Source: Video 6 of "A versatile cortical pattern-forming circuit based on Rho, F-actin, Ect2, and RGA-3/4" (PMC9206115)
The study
The authors use frog and starfish eggs, oocytes and embryos to ask what part RGA-3/4, a GAP (a protein that promotes inactivation of the GTPase Rho), plays in the behaviour of the cell cortex, including during cell division.

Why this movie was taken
It is part of the basic description of where RGA-3/4 is found in Xenopus laevis embryos. It shows epithelial cells of a living embryo, including a cell going through cytokinesis. The embryo expresses wild-type RGA-3/4 fused to three copies of GFP (orange in the merge), from a very low mRNA dose because higher expression disturbs cytokinesis, and mCherry-UtrCH, a probe for F-actin (blue/cyan in the merge). No drug is mentioned. The file opens with a single grey panel labelled F-actin and ends with a colour merge labelled RGA-3/4 and F-actin, so the same recording probably plays more than once, channel by channel; the order in between is not certain. Confocal time-lapse, 11 s per frame, played at 20 frames per second; no clock is visible in the first and last frames. Scale bar 25 µm.

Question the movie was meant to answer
Where is RGA-3/4 in the cells before and during division, and how does its distribution compare with that of F-actin?

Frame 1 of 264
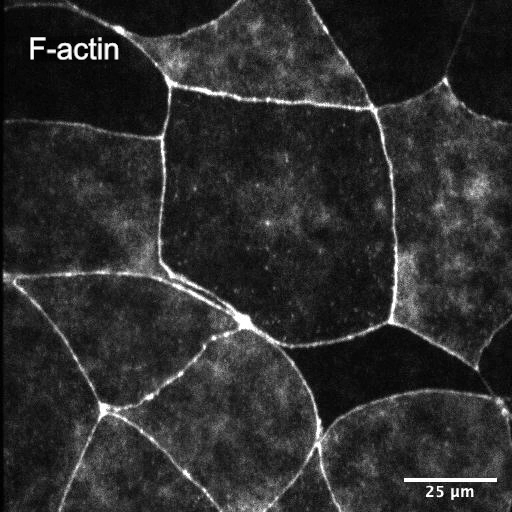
This is the surface epithelium of an early frog embryo, a sheet of large cells joined near their apical edges by junctions lined with actomyosin. Beneath each apical membrane lies a thin actin cortex. From other work, a dividing cell's spindle directs the RhoGEF Ect2 to activate Rho in a narrow equatorial zone, where formins build actin filaments and Rho-kinase activates myosin II. RGA-3/4 opposes this by speeding GTP hydrolysis on Rho, so where it sits should affect where and how long Rho stays active. The experiment asks where it goes relative to F-actin before and during division; only the F-actin probe is shown so far.

No cell has an evident cleavage furrow yet. UtrCH marks F-actin most strongly along cell borders and at vertices where several cells meet. The large central cell, about 60 µm across, has continuous borders but only sparse puncta and faint patches over its apical cortex, whereas several neighbours carry denser, cloudy cortical actin. It may be approaching or in mitosis, but F-actin alone cannot stage it. Uneven inheritance of the injected mRNA or differences in focal depth could also explain the darker cells, so brightness between cells is not a safe measure of actin content.

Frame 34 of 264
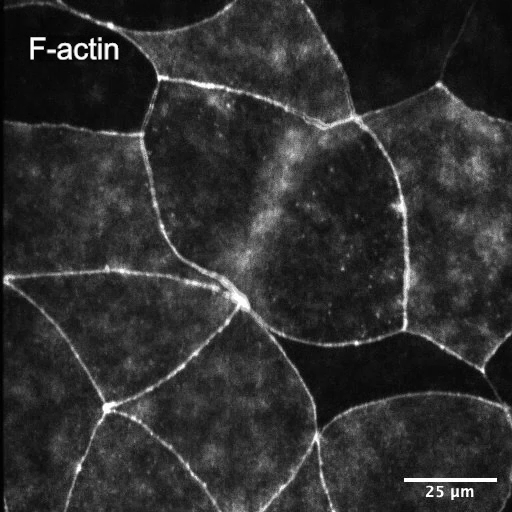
The central cell has entered cytokinesis, which supports the earlier suspicion that it was in or near mitosis. For about four minutes its apical cortex stayed sparse, with only puncta and shifting faint patches. Within about the next minute it built a broad F-actin band across its middle, while the cortex on either side remained poor in filaments. This is probably the cortical response to equatorial Rho activation after anaphase onset, with formins assembling actin and perhaps existing filaments flowing in; neither Rho nor the spindle is visible here.

The band is already contracting. By the current frame it is somewhat narrower, and the borders at both its ends bend inward, most clearly as a notch in the upper border. The flanks bulge outward as the cell lengthens across the division plane. The neighbours' borders follow the notch, so adhesion holds while they resist the pull, presumably generated by myosin II. Where RGA-3/4 sits relative to this band is not shown yet.

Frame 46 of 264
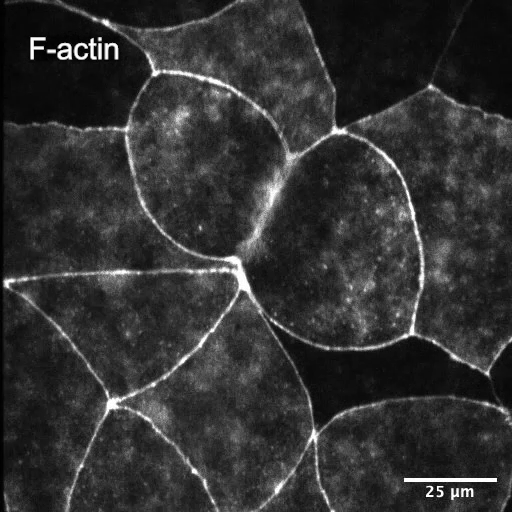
The contractile band is now driving the furrow inward. In just over two minutes the division plane has shortened by about a third, from roughly 48 to 31 µm, while the diffuse F-actin band has condensed into a narrower, brighter stripe. Myosin II sliding filaments together would explain both changes, although continued assembly could add to the brightness, as could the surface folding downward. The two halves have rounded into lobes as contents are displaced toward the poles.

Ingression is uneven: the upper border has moved in about twice as far as the lower one, perhaps because the multicellular vertex beside the lower end resists more. F-actin is thick at that vertex, and neighbours still follow the furrow, so adhesion appears to hold under load.

Meanwhile, cloudy actin patches return away from the equator, starting near the polar edges of both halves at about the same time, while the cortex flanking the right side of the furrow stays sparse. This probably reflects cortical recovery as mitosis ends, with assembly no longer confined to the furrow.

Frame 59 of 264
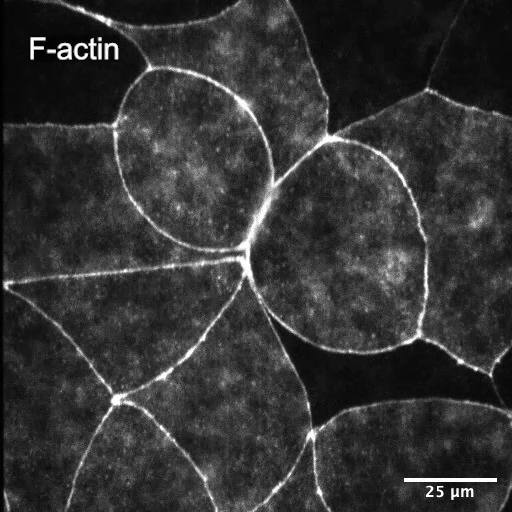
The furrow is still closing, though more slowly: over about 2.4 minutes the division plane shortens from roughly 31 to 19 µm, around 5 µm per minute against nearly 8 before. The F-actin band has compacted into a tight, bright line. Filaments packed by myosin, membrane folding inward and the start of a daughter-daughter junction could all contribute; UtrCH alone cannot separate them.

Closure remains lopsided, with the upper end again travelling about twice as far. The lower actin-rich vertex yields too, shifting toward the furrow, so it seems to resist the pull rather than act as a fixed anchor. The upper neighbour is drawn into a sharper wedge, with no visible gap.

Cortical actin recovery has spread from the polar region almost to the division plane in the left daughter, but in the right daughter a strip beside the furrow stays sparse. The patches shift over tens of seconds. They may be Rho-driven actin pulses or waves, as described in other frog embryo cells, resuming after mitosis.

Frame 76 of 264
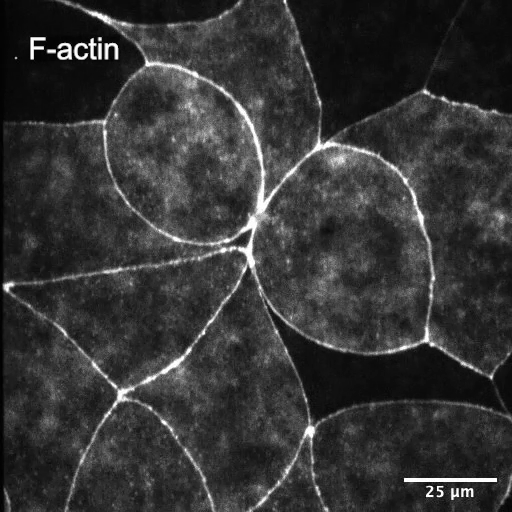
The daughters are approaching the end of furrow closure: over about 3 minutes their shared apical edge shortens from roughly 19 to 5 µm. Closure continues at about 4 µm per minute, with F-actin gathered into a compact bright focus. Myosin-driven compaction around the forming midbody probably explains this, but neither is labelled, and abscission cannot be judged from this view.

The earlier lopsidedness has lessened: the upper end moves only about one and a half times as far as the lower. The lower end has separated further from the actin-rich vertex, and the left neighbour's wedge there touches more of the right daughter. With the upper neighbour's wedge also advancing, neighbours now flank the furrow without a visible gap. In this epithelium cytokinesis is known to create new junctions both between the daughters and between each daughter and its neighbours (PMC5361196), which would preserve the sheet.

Actin patches keep appearing and fading across both daughters, so cortical actin remains dynamic. One daughter-neighbour border also brightens locally, then fades within about a minute, perhaps a brief Rho-driven junctional reinforcement.

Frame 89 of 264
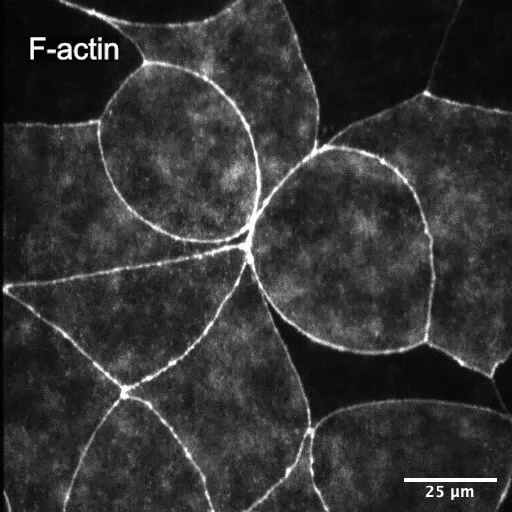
The daughters have largely finished pulling in their shared apical edge. After closing at about 4 µm per minute, it changes little over these 2.4 minutes, staying a few micrometres long. The hazy F-actin halo around the focus clears within about a minute, leaving a sharper, junction-like line between the daughters. This probably marks ring disassembly and a switch from contraction to a daughter-daughter junction, although a midbody sinking below the focal plane could look similar. UtrCH cannot show whether abscission has occurred.

Both neighbours stay wedged against the furrow without a visible gap, but the left neighbour's contact with the right daughter has stopped growing and may be slightly shorter, so the neighbours' advance has stalled too.

Away from the furrow, the right daughter makes a cortical actin patch beside its lower border that brightens and fades over about two minutes. Patches also turn over in non-dividing neighbours, so this is probably ordinary interphase cortical activity rather than leftover cytokinetic signalling.

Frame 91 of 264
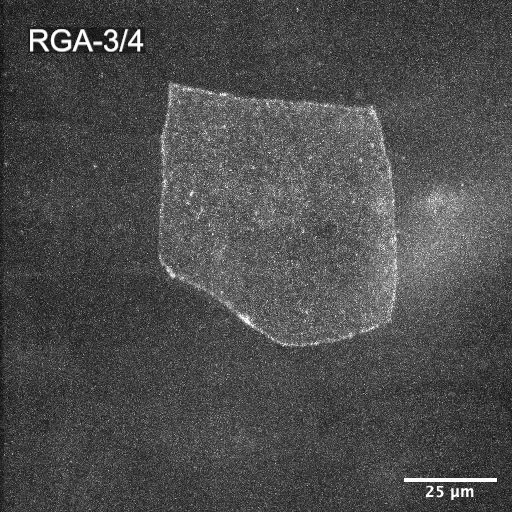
The recording has restarted in the RGA-3/4 channel, so the daughters have not fused back together: this is the central cell again before furrowing, still undivided and about 60 µm across.

RGA-3/4 sits along this cell's borders and, more weakly, across its apical cortex as fine grains with a few brighter puncta. It is somewhat concentrated at spots on the lower-left border, but no equatorial band has formed. This broadly resembles the earlier F-actin pattern of strong borders and sparse cortical puncta. Such placement would put the GAP where it could limit junctional and cortical Rho before division, but activity is not reported here.

Neighbours are nearly dark except for a hazy patch to the right. They need not lack the fusion: in another recording from this study RGA-3/4 is held in interphase nuclei and spreads over the whole cortex only when a cell enters mitosis, so the bright central cell is probably mitotic and its neighbours in interphase. Uneven mRNA inheritance could add to the contrast. Either way, much of the border signal probably belongs to the central cell's own side of the junctions.

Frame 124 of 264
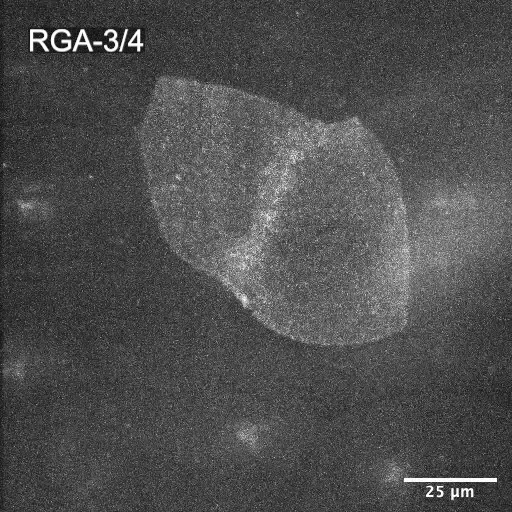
The dividing cell is now concentrating RGA-3/4 in an equatorial band, so this Rho inhibitor gathers where the cytokinetic cortex forms rather than being cleared from it. For roughly four minutes the GAP shows no band, while its border signal falls by up to about half, well before the band appears. Faint central patches then give way, within the next minute, to a broad band whose ends flare toward the borders. The band narrows slightly as the upper border notches and the lobes bulge outward.

This closely matches the F-actin band in place and timing. F-actin could be recruiting RGA-3/4, as proposed for cortical waves in frog and starfish cells, but active Rho or cortical flow could also bring it there. Its probable role is rapid Rho turnover while Ect2 keeps activating Rho; in frog embryos, concentration of Ect2 and RGA-3/4 at the equator is reported to produce high-amplitude Rho waves that direct cytokinesis (PMC10918254).

The early loss from junctions suggests the GAP was already redistributing around the mitotic cell. The bright spot near the band's lower end persists.

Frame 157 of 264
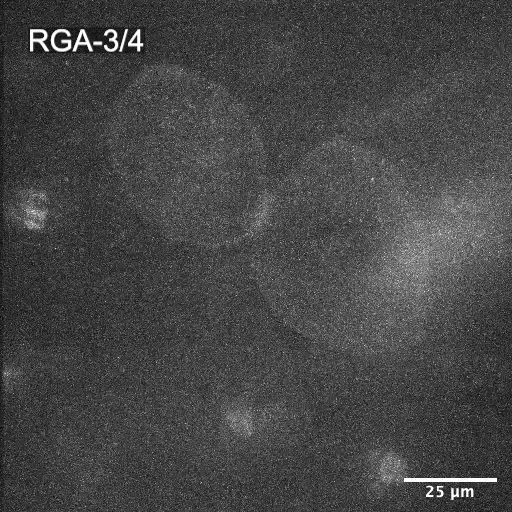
The dividing cell keeps RGA-3/4 on its furrow throughout ingression, so the GAP stays where Rho is presumably being activated and may keep Rho cycling as the zone contracts. Over about 6 minutes the band shortens from roughly 48 to 11 µm, tracking the earlier F-actin furrow. For the first two minutes it narrows and brightens as its flared ends are gathered in, consistent with contraction concentrating the protein, though continued recruitment could contribute. The bright border spot also stretches and ends up at the furrow's lower end.

RGA-3/4 then dims to about half its peak while the furrow is still closing, whereas F-actin became a compact bright focus. The apical cortex and borders of both daughters dim too, yet the background and the hazy signal in the right neighbour hardly change and spots in other neighbours sharpen. Bleaching is therefore unlikely to be the main cause; the dividing cell itself is probably withdrawing the GAP from its cortex.

The first actin patches returning over the daughters have only faint RGA-3/4 counterparts, much weaker than the furrow's.

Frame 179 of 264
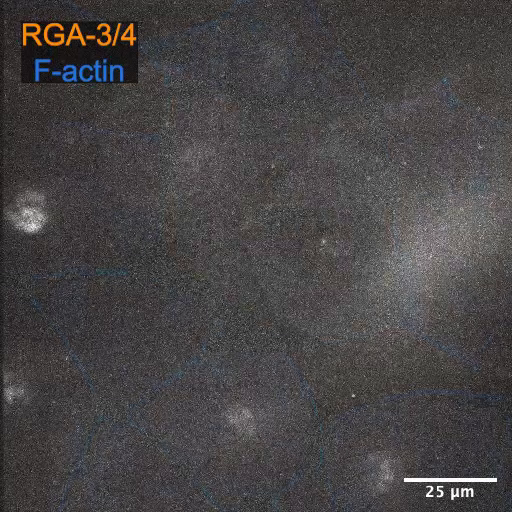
The daughters lose RGA-3/4 from the closing furrow: a short streak at first, it shrinks to a faint smear within about 80 s and is barely distinguishable roughly a minute later. At the equivalent stage F-actin was still a bright focus, which then became a lasting junctional line, so the GAP probably leaves first. The daughters' outlines also fade, but F-actin borders stayed sharp at these times, so a focal shift is an unlikely explanation.

The rounded bodies in neighbours, about 10 µm across, persist while the daughters' cortex dims, and the left one brightens. They are most likely interphase nuclei, where this fusion is found in other recordings of frog embryos. A hazy patch near the middle of the left daughter strengthens steadily against its dimming surroundings, and a smaller one appears late in the right daughter. These are probably re-forming nuclei importing RGA-3/4 and so withdrawing it from the cortex, though no DNA marker confirms it.

The faint F-actin borders now appearing belong to the restarting merge, blended with late RGA-3/4, so overlap cannot be judged yet.

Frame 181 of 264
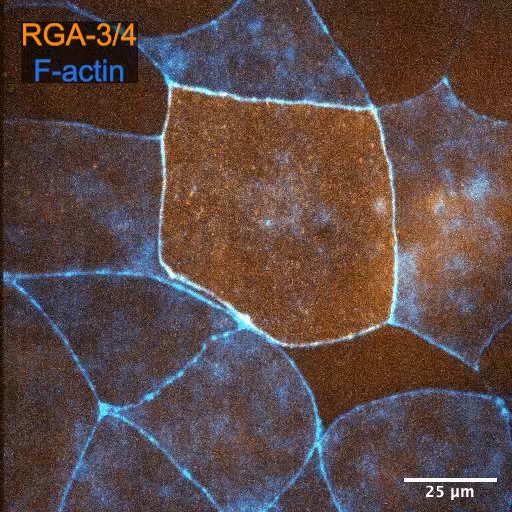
The merge returns to the central cell before division, so the daughters have not re-fused, and it gives the first direct comparison: RGA-3/4 and F-actin coincide along this cell's borders and at its bright lower-left vertex. Where a thin wedge of the left neighbour seems to separate two parallel junctions, the one bounding the central cell carries both signals, while the other carries mainly F-actin. This supports the idea that most of the border RGA-3/4 lies on the central cell's own side.

Overlap is looser over the apical cortex. RGA-3/4 is spread widely as fine grains, some without obvious F-actin, while the central actin patch has a faint RGA-3/4 counterpart rather than an equally strong one. F-actin, or the Rho activity that builds it, may therefore attract some of the GAP, but it does not account for the whole distribution, and much of the diffuse signal may be cytoplasmic.

The neighbours' rounded bodies are hardly evident at this early time. If they are interphase nuclei holding RGA-3/4, they probably lie mostly below this plane and rise or fill later.

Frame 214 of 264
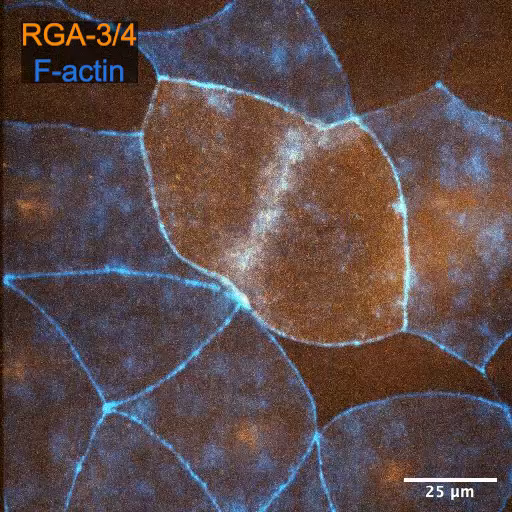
The dividing cell assembles RGA-3/4 and F-actin into the same equatorial band: after about four minutes with only faint central patches, both appear across its middle within roughly a minute. Neither visibly leads at this sampling. They then narrow together as the upper border notches. The match is broad rather than exact, since F-actin is strongest in patches along the core while paler mixed signal flares at the ends. F-actin binding and shared recruitment downstream of Rho both fit.

RGA-3/4 weakens along this cell's borders while F-actin there stays sharp and falls much less. This favours a real shift away from junctions over simple defocus. The loss is already well advanced before the band appears, so competition from the furrow cannot have started it, though it may add to it later.

The lower-left vertex moves about 5 µm toward the furrow. A kinked junction between two neighbours at this vertex straightens before the band appears, so cell-shape change or local tension precedes furrow pull.

The neighbours' rounded bodies, probably interphase nuclei, emerge while junctions remain focused, so a late focal shift alone cannot explain them.

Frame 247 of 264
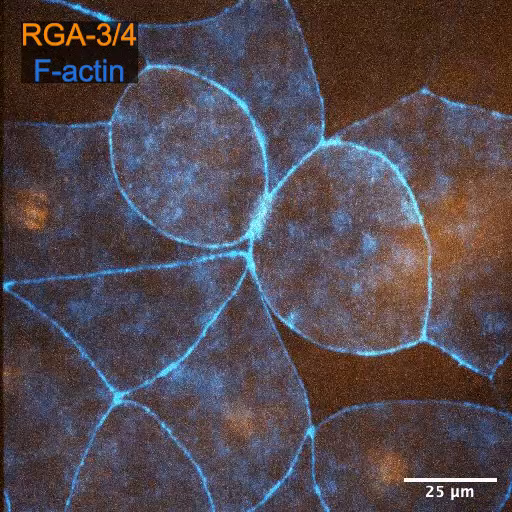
The daughters close their furrow from roughly 48 to 11 µm in about 6 minutes, and RGA-3/4 declines there before contraction ends. The GAP and F-actin share the band during the first 2 minutes, as it narrows and brightens. RGA-3/4 then falls from about 3 minutes and reaches roughly half its peak by the end, while F-actin keeps strengthening and then holds, so the furrow looks increasingly actin-dominated although some GAP remains. Because F-actin stays bright in the same focal plane, defocus is a weak explanation. Falling active Rho could release the GAP while the existing actomyosin keeps contracting.

However, RGA-3/4 also fades along the daughters' borders and interior, so the loss is cell-wide. Surrounding signal stays steady and the left neighbour's probable nucleus brightens, so bleaching is unlikely to dominate; uptake into re-forming daughter nuclei could drain the whole cortex.

Returning cortical actin patches show at most faint RGA-3/4 early on and little later, least in the left daughter. The brief junctional actin flare on the left daughter shows none, but it may lie partly in the neighbour, whose GAP may be nuclear.

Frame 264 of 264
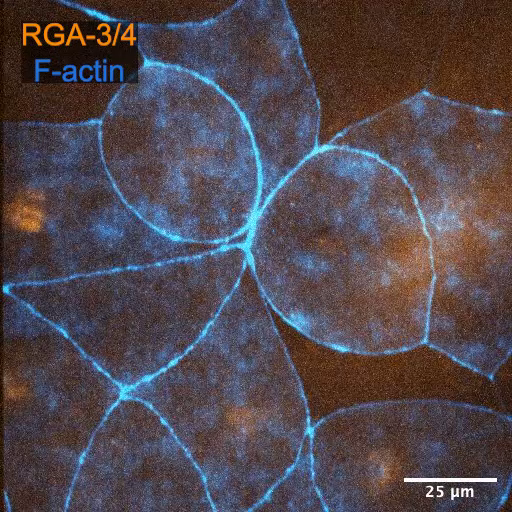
The daughters finish their furrow closure with a dwindling trace of RGA-3/4 at the division plane. Over about 3 minutes their shared edge shortens from roughly 11 to 4 µm, mostly in the first two minutes, as the F-actin haze condenses into sharp, junction-like lines. The GAP looks absent beneath the strong actin signal here, but the separate RGA-3/4 recording showed a small streak shrinking with the edge for most of this time, so late contraction cannot be said to proceed without it. The flanking neighbours stay wedged close without a visible gap.

Both daughters now carry coarser, shifting cortical actin patches, and local actin flares along their borders come and go without clear RGA-3/4 counterparts. A hazy RGA-3/4 patch persists mid-cell in the left daughter and a small one appears in the right, as expected if nuclei are re-forming and importing the GAP, though without a DNA marker this remains probable rather than shown.

Overall, RGA-3/4 shares the borders and then the equatorial band with F-actin, but fades earlier. It probably restrains Rho while the active zone forms and ingresses.

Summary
In this epithelium, a dividing cell constricts with an actomyosin ring, presumably driven by equatorial Rho, while neighbours stay attached. Each channel replays the same roughly 15-16 minutes. For the first 4 minutes the central cell holds RGA-3/4 and F-actin along its borders, with a sparse apical actin cortex, and the border RGA-3/4 already weakens. Between 4 and 5 minutes it builds an equatorial band containing both, with neither visibly leading. By 6 minutes the border notches and the furrow starts to ingress. From 6 to 8 minutes the division plane shortens from roughly 48 to 31 µm as the band narrows and brightens, consistent with myosin-driven contraction. Furrow RGA-3/4 peaks near 8 minutes, falls to about half by 11-12 minutes and is barely detectable by about 14.5, so a dwindling pool accompanies nearly all of closure. By 14-16 minutes closure ends, leaving a short, actin-rich, junction-like edge. Cortical actin patches return, and neighbours remain wedged against the furrow without a visible gap. Rho, myosin and abscission were not seen.

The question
The movie answers this partly: location before and during furrowing is clear, cause is not. Before division, RGA-3/4 shares the borders with F-actin and is spread as fine apical grains, with only a faint counterpart to the central actin patch (frames 91, 181). During cytokinesis it joins F-actin in the equatorial band (frames 34, 124, 214), with broad rather than exact overlap. It then declines while F-actin persists (frames 157, 247, 264). The GAP therefore sits where Rho is presumably active, fitting rapid Rho turnover, but Rho activity is not reported. Neighbours are dark at the cortex probably because they are in interphase and hold RGA-3/4 in their nuclei, as another recording from this study shows, rather than because they lack it. One dividing cell and a weak signal limit conclusions.

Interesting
1. RGA-3/4 declines at the furrow while F-actin is still strengthening, starting when the edge is about 30 µm long. Falling active Rho could release it while existing actomyosin keeps contracting, or the whole cortex could be drained, since the fading is cell-wide. I am confident in the timing, because surrounding signal stays steady and actin stays in focus, but not in the cause. Imaging a Rho probe with RGA-3/4 in cells whose nuclear import is blocked would separate the two.

2. RGA-3/4 may be handed between nucleus and cortex each cell cycle. Rounded bodies about 10 µm across in neighbours are very likely interphase nuclei, and a hazy patch strengthens in the left daughter, with a smaller one late in the right, as their cortex dims. In another recording of this fusion, nuclear signal spreads over the cortex at mitotic entry. Import into these daughters is probable; a histone marker, z-stacks and a mutant lacking nuclear import could show whether it ends the GAP's cortical action.

3. Cortical actin patches that return in both daughters have at first only faint RGA-3/4 counterparts, and later little or none in the left daughter. Interphase patches may run on little RGA-3/4 because most of it is nuclear, perhaps using another GAP. Confidence is low because weak signal could hide the GAP. Tagging endogenous RGA-3/4, imaging Rho, and depleting RGA-3/4 would test whether the patches depend on it.

